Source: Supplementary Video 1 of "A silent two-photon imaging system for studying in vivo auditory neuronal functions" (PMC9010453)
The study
The authors build a two-photon microscope that steers its laser with acousto-optical deflectors instead of moving mirrors, and use it to image auditory cortex in awake, head-fixed adult male marmosets.

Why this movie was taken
It shows one field in primary auditory cortex during a trial with tones rising in pitch. Cells express the calcium sensor GCaMP6s from a virus under a CaMKII promoter (grey, brighter when calcium rises). Single panel, one plane about 200-300 µm below the brain surface, full-frame scanning at 23.5 frames per second. Trials last 20 s; in the middle, 73 pure tones of 0.2 s each play at 50 dB SPL, climbing in semitone steps from 440 to 28160 Hz. The video is motion-corrected, averaged over 10 repetitions and played at original speed with the sound. The original image was about 650 pixels wide at 0.585 µm per pixel, resized here; no scale bar or clock is visible in the frames supplied.

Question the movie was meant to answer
Does fluorescence change in this field during the tone sequence, and if so where and when?

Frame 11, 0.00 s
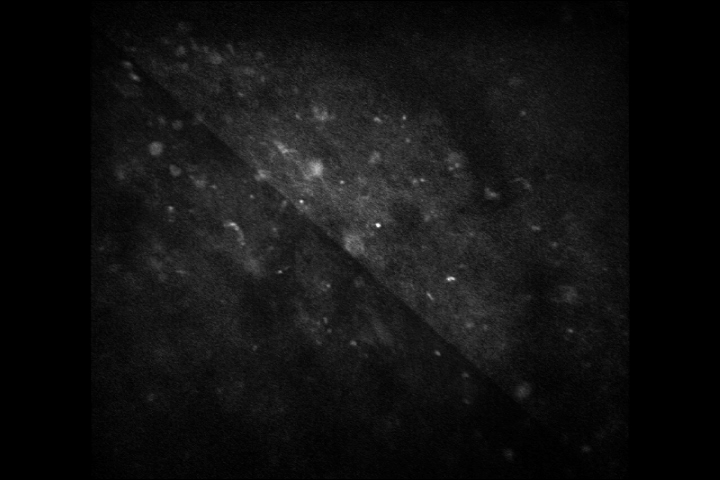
This field of primary auditory cortex, probably in layer 2/3, holds mainly excitatory pyramidal neurons, because the CaMKII promoter favours them. Sound reaches them through thalamus and local cortical circuits. When a neuron spikes, calcium enters through voltage-gated channels, binds GCaMP6s and brightens it. The sensor rises over a few hundred milliseconds and decays over about a second or more, so it smears responses across several 0.2 s tones.

Marmoset A1 is known to be tonotopic (PMC7269667), so neurons in a patch about 380 µm wide should share roughly similar best frequencies. As pitch climbs, the moment a cell brightens should indicate its preferred range, with some sensor lag.

If the tones are centred in the trial, they start near 2.7 s, so the cortex is now in pre-stimulus silence. A few rounded somata about 10-15 µm across glow weakly amid diffuse neuropil of fine dendrites and axons. This is resting fluorescence, set by expression level as well as calcium, so a brighter cell need not be more active. The compact bright specks and curved segment may be neurites or, in adult primate, autofluorescent lipofuscin; lack of change would favour the latter. The straight diagonal brightness step is most likely a fade-in of the video, not an anatomical border.

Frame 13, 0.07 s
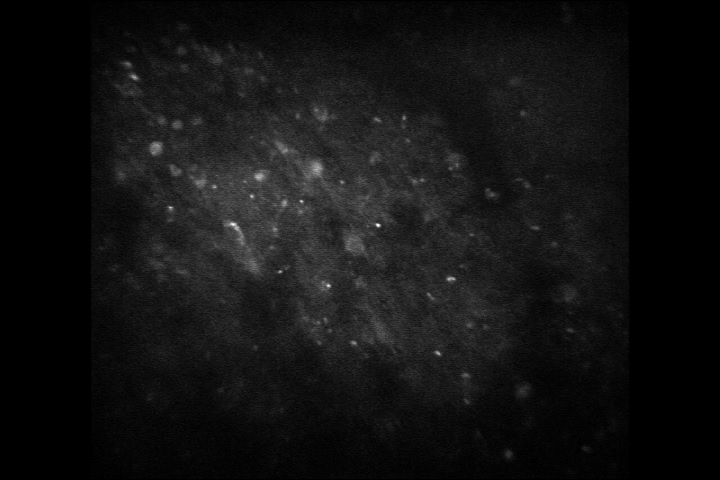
The neurons show no detectable response over these 0.07 s, and the cortex is still in pre-stimulus rest. Fluorescence evens out across the diagonal, but not as calcium would change it: somata, neuropil and specks on one side change together until the step disappears. GCaMP6s rises over roughly a hundred milliseconds or more and decays far more slowly, and no known circuit would switch cells along a ruler-straight line. The image is most likely still fading in, so the first frame is a poor baseline for measuring tone responses.

With the step gone, the neuropil forms a more continuous mesh across the former line, and the same somata stay in place. The curved bright segment now continues into a softer streak, about 40 µm in all, which favours a neurite, an elongated cell or a vessel-associated process over a lipofuscin granule, though one plane cannot settle it.

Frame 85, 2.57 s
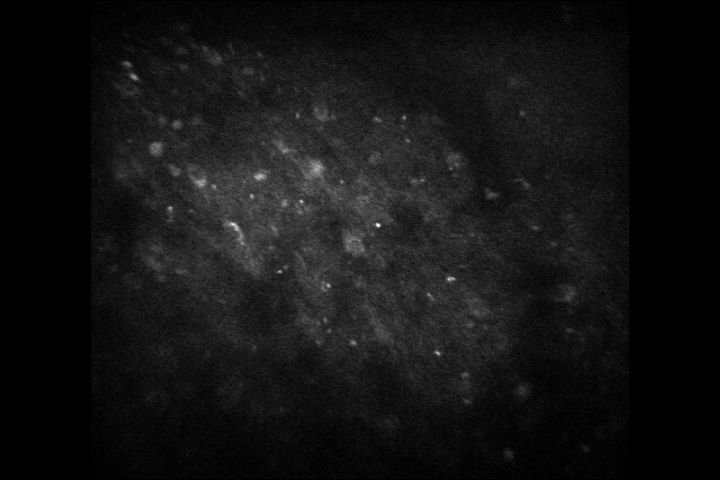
The cortex stays close to rest through these 2.5 s of presumed silence, with small fluctuations rather than a strong response. One ring-shaped soma on the far side brightens over the first second or so and fades again. From about 2.0 s the neuropil rises by roughly 5%, and the filled soma above the field centre, which had dimmed a little, recovers to slightly above its starting level. Because this begins before the expected tone onset, it is probably spontaneous or arousal-related activity that happened to survive averaging, or the tones may start a few tenths of a second earlier than assumed. Averaging 10 trials dilutes spikes not locked to trial time, so this quiet does not mean the cells are silent.

Two somata, one above the curved process and a larger one near the field centre, show brighter rims around darker interiors. This fits GCaMP6s in the cytoplasm, largely excluded from the nucleus, as expected in healthy expressing neurons. The upper cell gains about a fifth in brightness, while the central one changes little.

The specks stay steady in size and brightness, so the imaged plane is stable and these small changes are likely calcium. Without sound this steadiness alone cannot separate lipofuscin from quiet neurites. This period gives a better baseline than the first frame.

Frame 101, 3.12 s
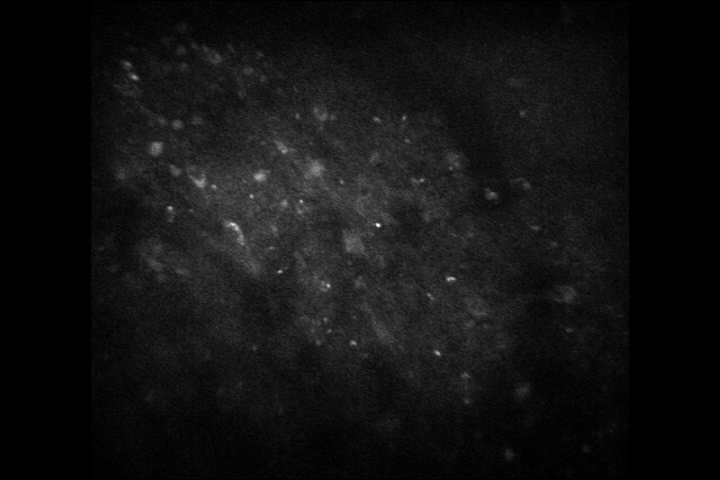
The neurons lose signal across the field as the tone sequence probably opens, instead of showing an onset response. If the tones began near 2.7 s, the animal has heard about two semitone steps, around 440-466 Hz. Spikes should reach cortex within tens of milliseconds, so about 0.4 s leaves GCaMP6s time to begin reporting a strong onset response, but a weak one could be hidden in its slow rise. Instead neuropil falls by about 8%, the central soma by a similar fraction and the filled soma above it by about 16%, undoing the small rise before the tones.

This shared decline fits calcium clearance after that earlier activity, or low tones withdrawing drive from cells tuned elsewhere. The specks do not dim, so less light is not the reason. Brief changes in how dark the central nucleus looks are within the noise.

The lack of excitation fits neurons tuned well above these low pitches. It does not show the cells are unresponsive to sound.

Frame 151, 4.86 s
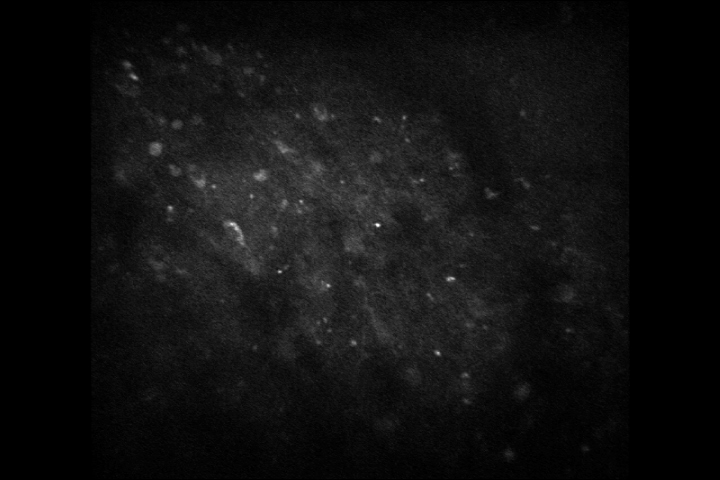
The neurons still show no excitatory response as pitch climbs to roughly 780 Hz, about eleven semitone tones into the sequence if it began near 2.7 s. Instead, the population keeps losing calcium signal. The filled soma above the field centre fades most, by about a quarter over 1.7 s, the larger one near the centre by about 15%, and the neuropil and several other somata dim by smaller amounts.

This slow, field-wide decline fits calcium clearance and GCaMP6s decay after earlier activity. Low tones could also be suppressing cells tuned higher, as inhibition is known to do in awake marmoset A1, but the fading alone cannot show that. The compact specks keep their brightness, sharpness and position, so neither loss of light nor a focal shift explains it.

The silent period may therefore not have been a true calcium floor, which weakens my earlier choice of it as baseline.

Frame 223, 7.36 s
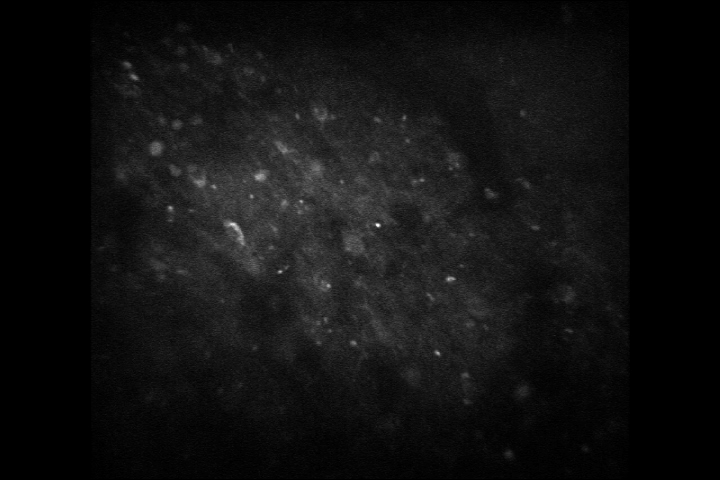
The population still shows no strong tone response as pitch climbs about an octave, from roughly 0.8 to 1.6-1.7 kHz if the sequence began near 2.7 s. The decline bottoms out near 5.2 s. The large soma near the field centre and the filled soma above it then regain about 15% each by the end, while the neuropil recovers by only several percent and most other somata hold nearly level.

These are the two cells that faded most. A modest calcium rise could mean that tones are nearing the edge of their tuning, with GCaMP6s summing weak responses to successive tones, or that an earlier suppression is lifting. Slow spontaneous fluctuation is also possible, because these cells varied by similar amounts before the tones. The steady specks argue against refocusing.

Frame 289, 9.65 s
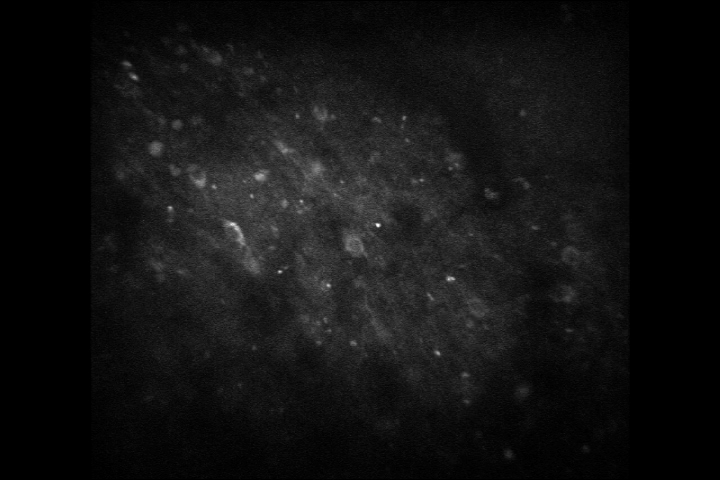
A few scattered neurons now show the clearest candidate calcium rises so far, as pitch climbs from about 1.7 to 3.1 kHz if the sequence began near 2.7 s. The large soma near the field centre strengthens gradually from about 8.0-8.5 s, gaining about 20%, and ends as a bright cytoplasmic ring around a dimmer nucleus, with a short process at its edge. A ring-shaped soma on the far side emerges abruptly after 9.3 s, gaining about a third, and a second one near it brightens less. The neuropil rises by only several percent, mostly after 9 s.

This looks like sparse recruitment: spikes in a few cells whose tuning includes this range, with GCaMP6s summing calcium over successive tones. The staggered timing would fit different best frequencies, or just different response strengths. The compact specks stay unchanged, so the rings are not simply coming into focus. The far-side soma also brightened during the silent period, however, so spontaneous activity competes. Whether the signals follow the coming tones or decay slowly is the better test.

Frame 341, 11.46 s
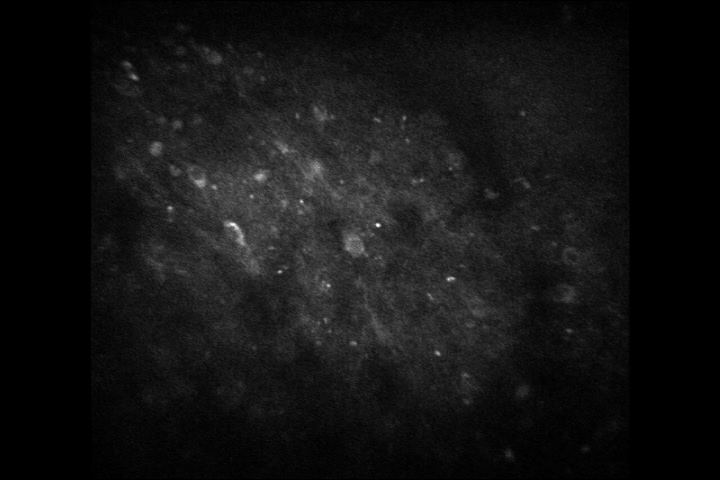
The candidate responders hold or fade, then a shared rise begins at the very end, as pitch climbs from about 3.1 to 5.3 kHz if the sequence began near 2.7 s. The large central soma stays near its raised level from 9.65 to about 11.2 s, even when its nucleus is hard to see. The far-side soma that appeared abruptly loses most of its gain by about 11 s, as expected of a short calcium transient decaying in GCaMP6s.

From about 11.3 s the central soma and the filled soma above it gain roughly 15%, and the neuropil starts upward with them. Several cells and the neuropil turning up together suggests that the tones are entering the range that drives this patch. The rise is too young to tell from a fluctuation. Noise in single frames can fill or empty a weak ring, so changes in outline alone say little about spiking.

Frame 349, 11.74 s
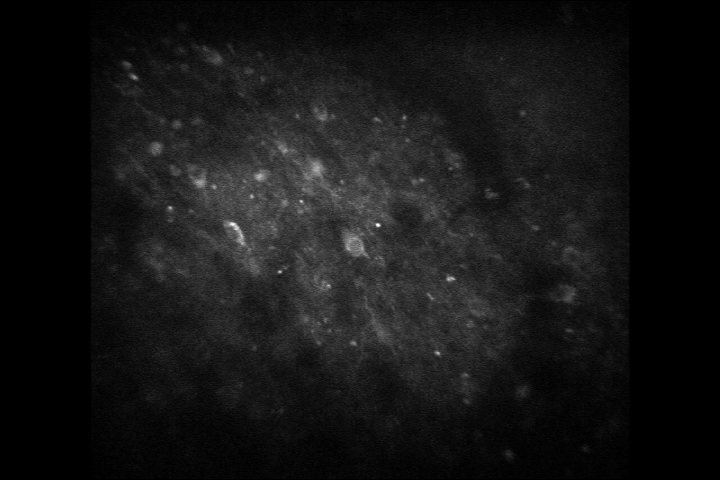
The patch begins a shared calcium rise as pitch climbs from about 5.3 to 5.9 kHz, if the sequence began near 2.7 s. The central soma and the filled soma above it gain about 15% in under 0.3 s, the faster part after about 11.6 s. The neuropil rises by nearly a tenth, and far-side somata and the wedge below the centre brighten too. Many cells and their surrounding dendrites and axons rising together, after seconds of near-stillness, fits tones reaching the range this local circuit prefers. The speed suits GCaMP6s reporting calcium entry during a volley of spikes and synaptic input.

The central soma brightens together with the short process at its edge, probably the base of a dendrite, as expected when spikes admit calcium into both. The compact specks keep their brightness and sharpness against the rising background, so the change is not refocusing.

The curved segment now looks like one side of a fainter closed outline, so it may be the rim of an elongated soma and not the neurite I favoured earlier. Continued rise over the next second would favour a tone response.

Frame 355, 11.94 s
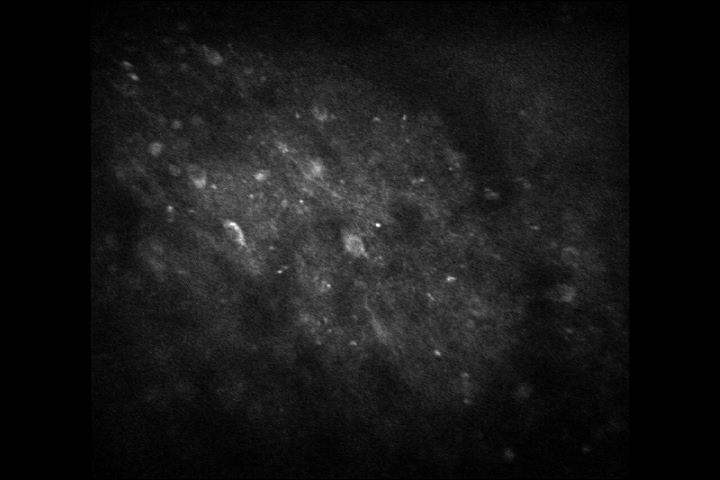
The shared calcium rise continues and spreads through the field during about one semitone step (5.9 to 6.3 kHz if the sequence began near 2.7 s). The neuropil gains several percent more in 0.2 s, most visibly between the curved segment and the filled soma, where fine oblique processes also brighten. Neuropil pools signal from many dendrites and axons, so this points to tone-driven input and local firing shared across the patch.

The cells rise with it. The central soma gains nearly a tenth, the filled soma continues more slowly, and the wedge and neurite below the centre gain roughly 10-15%. The curved cell gains about a tenth, including its formerly dim interior, the first sign that it is a live neuron loading with calcium and not an inert bright object. Far-side somata gain too.

The compact specks stay the same, so focus or light level cannot explain it. A rise lasting beyond the next few tones, with its own decay, would confirm a response.

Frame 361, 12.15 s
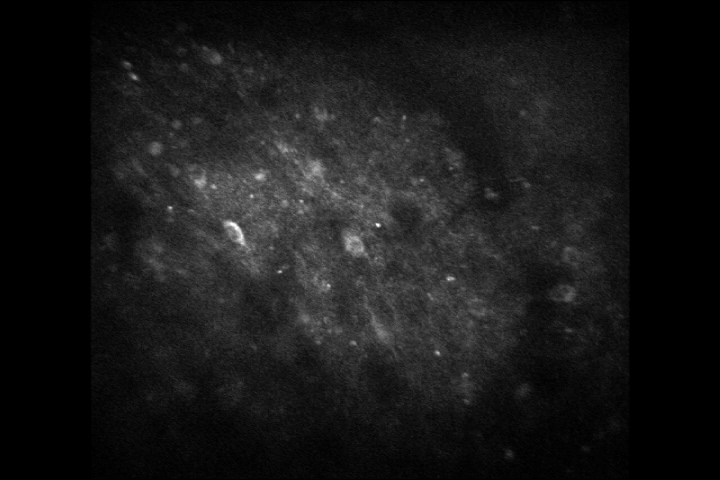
The population response nears its peak through roughly the 6.3-6.6 kHz step, if the sequence began near 2.7 s. The neuropil climbs about another 5% and now stands about a third above its level at 11.2 s, a far larger change than any earlier fluctuation. So the patch as a whole is responding, with many neurons and their inputs taking part.

Cells differ in phase. The central soma and the filled soma above it are levelling off, so their spiking has probably stopped increasing. The curved cell rises fastest, by about 15% in 0.2 s, while the wedge below the centre and both far-side rings keep gaining. Such staggering would fit best frequencies spread around this range. As the somata brighten, cytoplasmic rings around darker nuclei stand out, because calcium-bound GCaMP6s is mostly cytoplasmic.

The curved segment now closes around a darker interior, roughly 10 by 17 µm, which strengthens the soma-rim reading. Its thicker, brighter side was visible at rest, but the added signal fits calcium. The specks remain unchanged.

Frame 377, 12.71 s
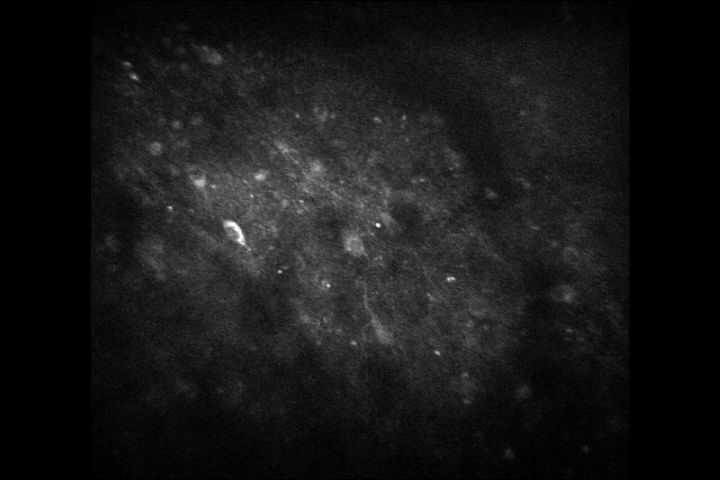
The shared response peaks near 12.3 s and starts to decline, while some cells outlast it, as pitch climbs from about 6.6 to 7.9 kHz if the sequence began near 2.7 s. The neuropil slips by a few percent from its peak. The central soma, the filled soma and a far-side ring fade by about 10-15%, as expected when tones move past their preferred range and GCaMP6s releases calcium.

The curved cell peaks by about 12.5 s and then holds, now about 60% above its level a second and a half earlier, while a thin tapering process emerges from one end. This is a soma with a neurite responding to tones for longer than its neighbours, so it is probably tuned a little higher or more broadly.

Below the centre, the thin neurite now runs clearly for about 40 µm into a wedge about 10 µm wide, probably a pyramidal soma tapering into its apical dendrite. Its signal peaks near 12.2-12.5 s, so calcium in the dendrite probably makes it visible. Two faint elongated somata beside the central cell also hold a small gain.

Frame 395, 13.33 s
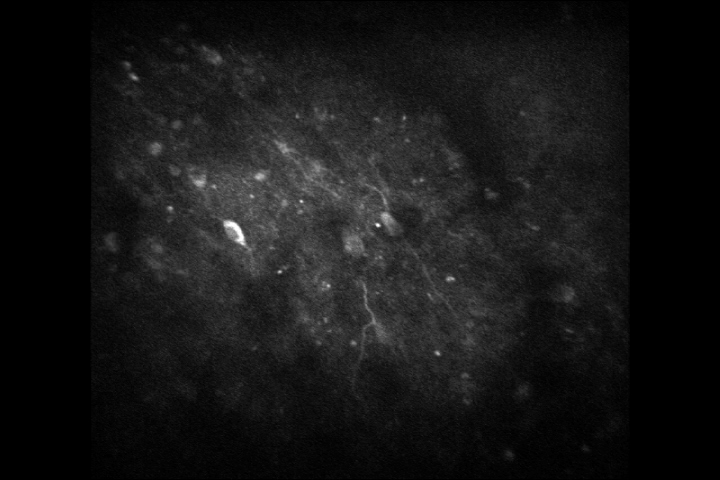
Individual neurons now keep rising while the shared response falls, as pitch climbs from about 7.9 to 9.4 kHz if the sequence began near 2.7 s. An elongated soma beside the central cell gains about 30%, mainly after 12.9 s, with a process at one end and a fainter one trailing tens of micrometres beyond the other. The curved cell rises again by more than a tenth, and a small soma at the field's edge also brightens. Below the centre, the thin neurite stays bright as its wedge fades, and a second branch extends about 45 µm past the wedge. Spikes can backpropagate into dendrites, so GCaMP6s could light soma and processes together within this time.

Meanwhile neuropil falls a few percent, though it remains well above its level before 11 s, and the central soma and far-side ring keep fading. This handover from early to later cells fits best frequencies spread over part of an octave. The specks keep their sharpness, so cells are not drifting into view. My simple soma-to-apical-dendrite reading is too narrow, because the neurite branches beside the wedge.

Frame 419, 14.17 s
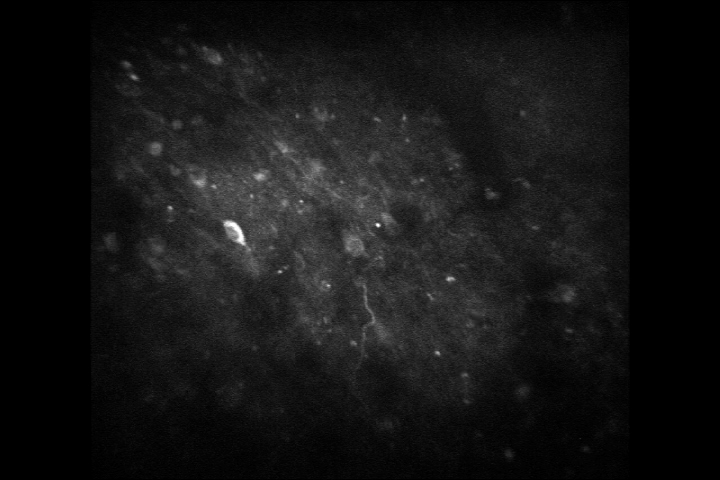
The elongated soma beside the central cell loses much of its signal along with its processes, ending a peak of about one second, as pitch climbs from about 9.4 to 11.8 kHz if the sequence began near 2.7 s. The soma fades steadily from about 13.4 s and is faint by 14.2 s, roughly back to its level of 12.3 s. This fits a brief spike burst ending as tones leave the range that drove it, probably near 8-9 kHz allowing for sensor lag, with pumps then clearing calcium and GCaMP6s releasing it.

A bright speck beside this soma stays sharp, so defocus does not explain the loss. The neuropil eases down only slightly and remains raised. The oblique processes beside the filled soma dim too, as expected if they share in the declining activity.

The curved cell stays bright, and the branched neurite below the centre fades only slightly. Without a comparable decay, they are probably still being driven: sensor release alone should already have dimmed them over this time.

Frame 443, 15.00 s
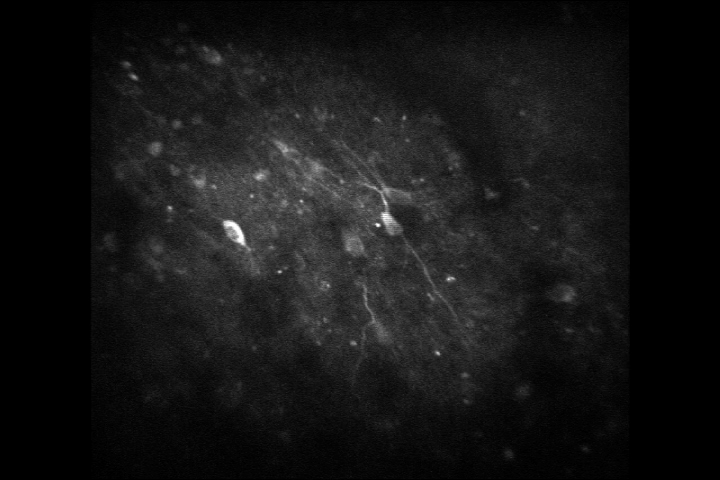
The elongated soma beside the central cell now produces the clearest single-cell calcium event so far, as pitch climbs from about 11.8 to 14.9 kHz if the sequence began near 2.7 s. It returns to a small peak near 14.5 s, when the curved, filled and central cells also rise slightly, dips, then brightens sharply after 14.86 s. Soma, branching dendrites and a roughly 90 µm process from the other pole light up together, as expected if a spike burst opens calcium channels and spreads into dendrites.

A second, elongated soma touching these dendrites begins to rise at the same moment, but is still dim. The adjacent speck and the central cell hardly change over this jump, so the event is local and real. Striping across the first soma is interleaved lines from successive images, expected while brightness climbs fast.

This return weakens my earlier suggestion that pitch had left the cell's tuning. About 20% of neurons sampled in awake marmoset A1 had several preferred frequencies (PMC3865599), which could give two events. Alternatively, a large burst in one or two of the ten repetitions could survive averaging; only single trials could tell.

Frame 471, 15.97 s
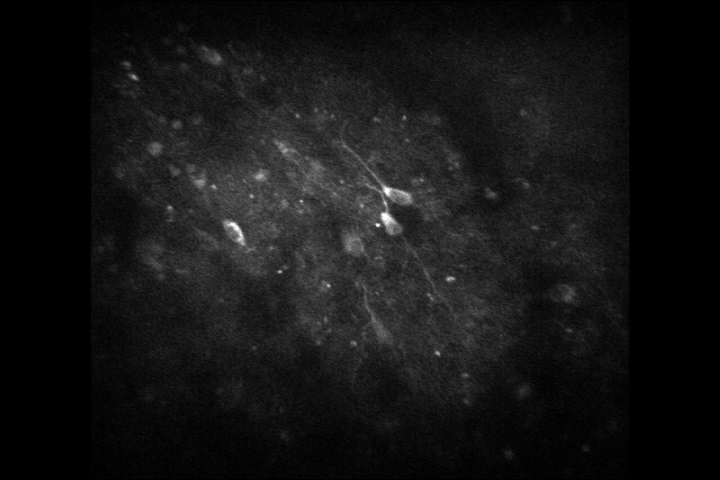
The second neuron, touching the first responder's dendrites, now reaches full brightness as pitch climbs from about 14.9 to 19.9 kHz (if the sequence began near 2.7 s). Its soma, roughly 20 µm long, had started up with the first cell, pauses on a partial rise, then steps up after about 15.3 s and peaks near 15.75 s, with an oblique process more than 40 µm long brightening alongside it. That process probably belongs to this neighbour, so I likely assigned one branch to the wrong cell last time.

The neighbour reaches half its rise about 0.3 s after the first cell, too long for a single synaptic delay; slightly higher tuning fits better. The first soma is near its plateau by 15.1 s, begins to fall after about 15.6 s and has lost about a fifth by the end, its long process fading with it. Two adjacent neurons peaking in sequence strengthens the tone-response reading, though single trials must still confirm it.

The curved cell loses more than a quarter of its brightness and the lower neurite also weakens, so cells driven by lower tones are now clearing calcium. The neuropil eases only slightly.

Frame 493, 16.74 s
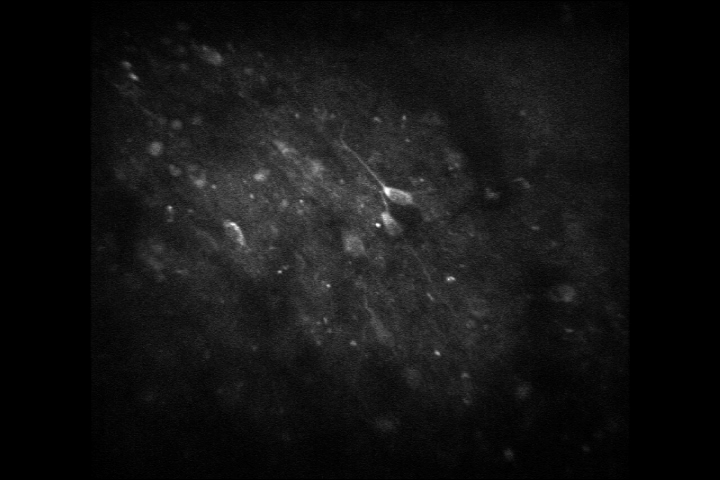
The two neighbouring neurons separate in time: the first responder loses calcium signal while the second is driven again, as pitch climbs from about 19.9 to 25.1 kHz (if the sequence began near 2.7 s). The first soma fades mostly by about 16.4 s and then nearly levels off, with its trailing process and a short side branch fading too. Reduced spiking followed by calcium clearance and GCaMP6s decay would do this, perhaps because the tones have passed its preferred range.

The second soma and its oblique process dip by about a tenth until 16.25 s, then recover to a second peak near 16.6-16.75 s. Sensor decay cannot make a signal rise again, so the cell is probably firing to tones above 20 kHz. This is within marmoset hearing: brainstem responses have been tested up to 32 kHz (PMC8148503). The shared time course supports my reassignment of that process. The filled soma also rises by about 15%.

The speck beside the first soma stays sharp, so the changes are not defocus. The curved cell and lower neurite keep fading, as expected of cells tuned to lower tones.

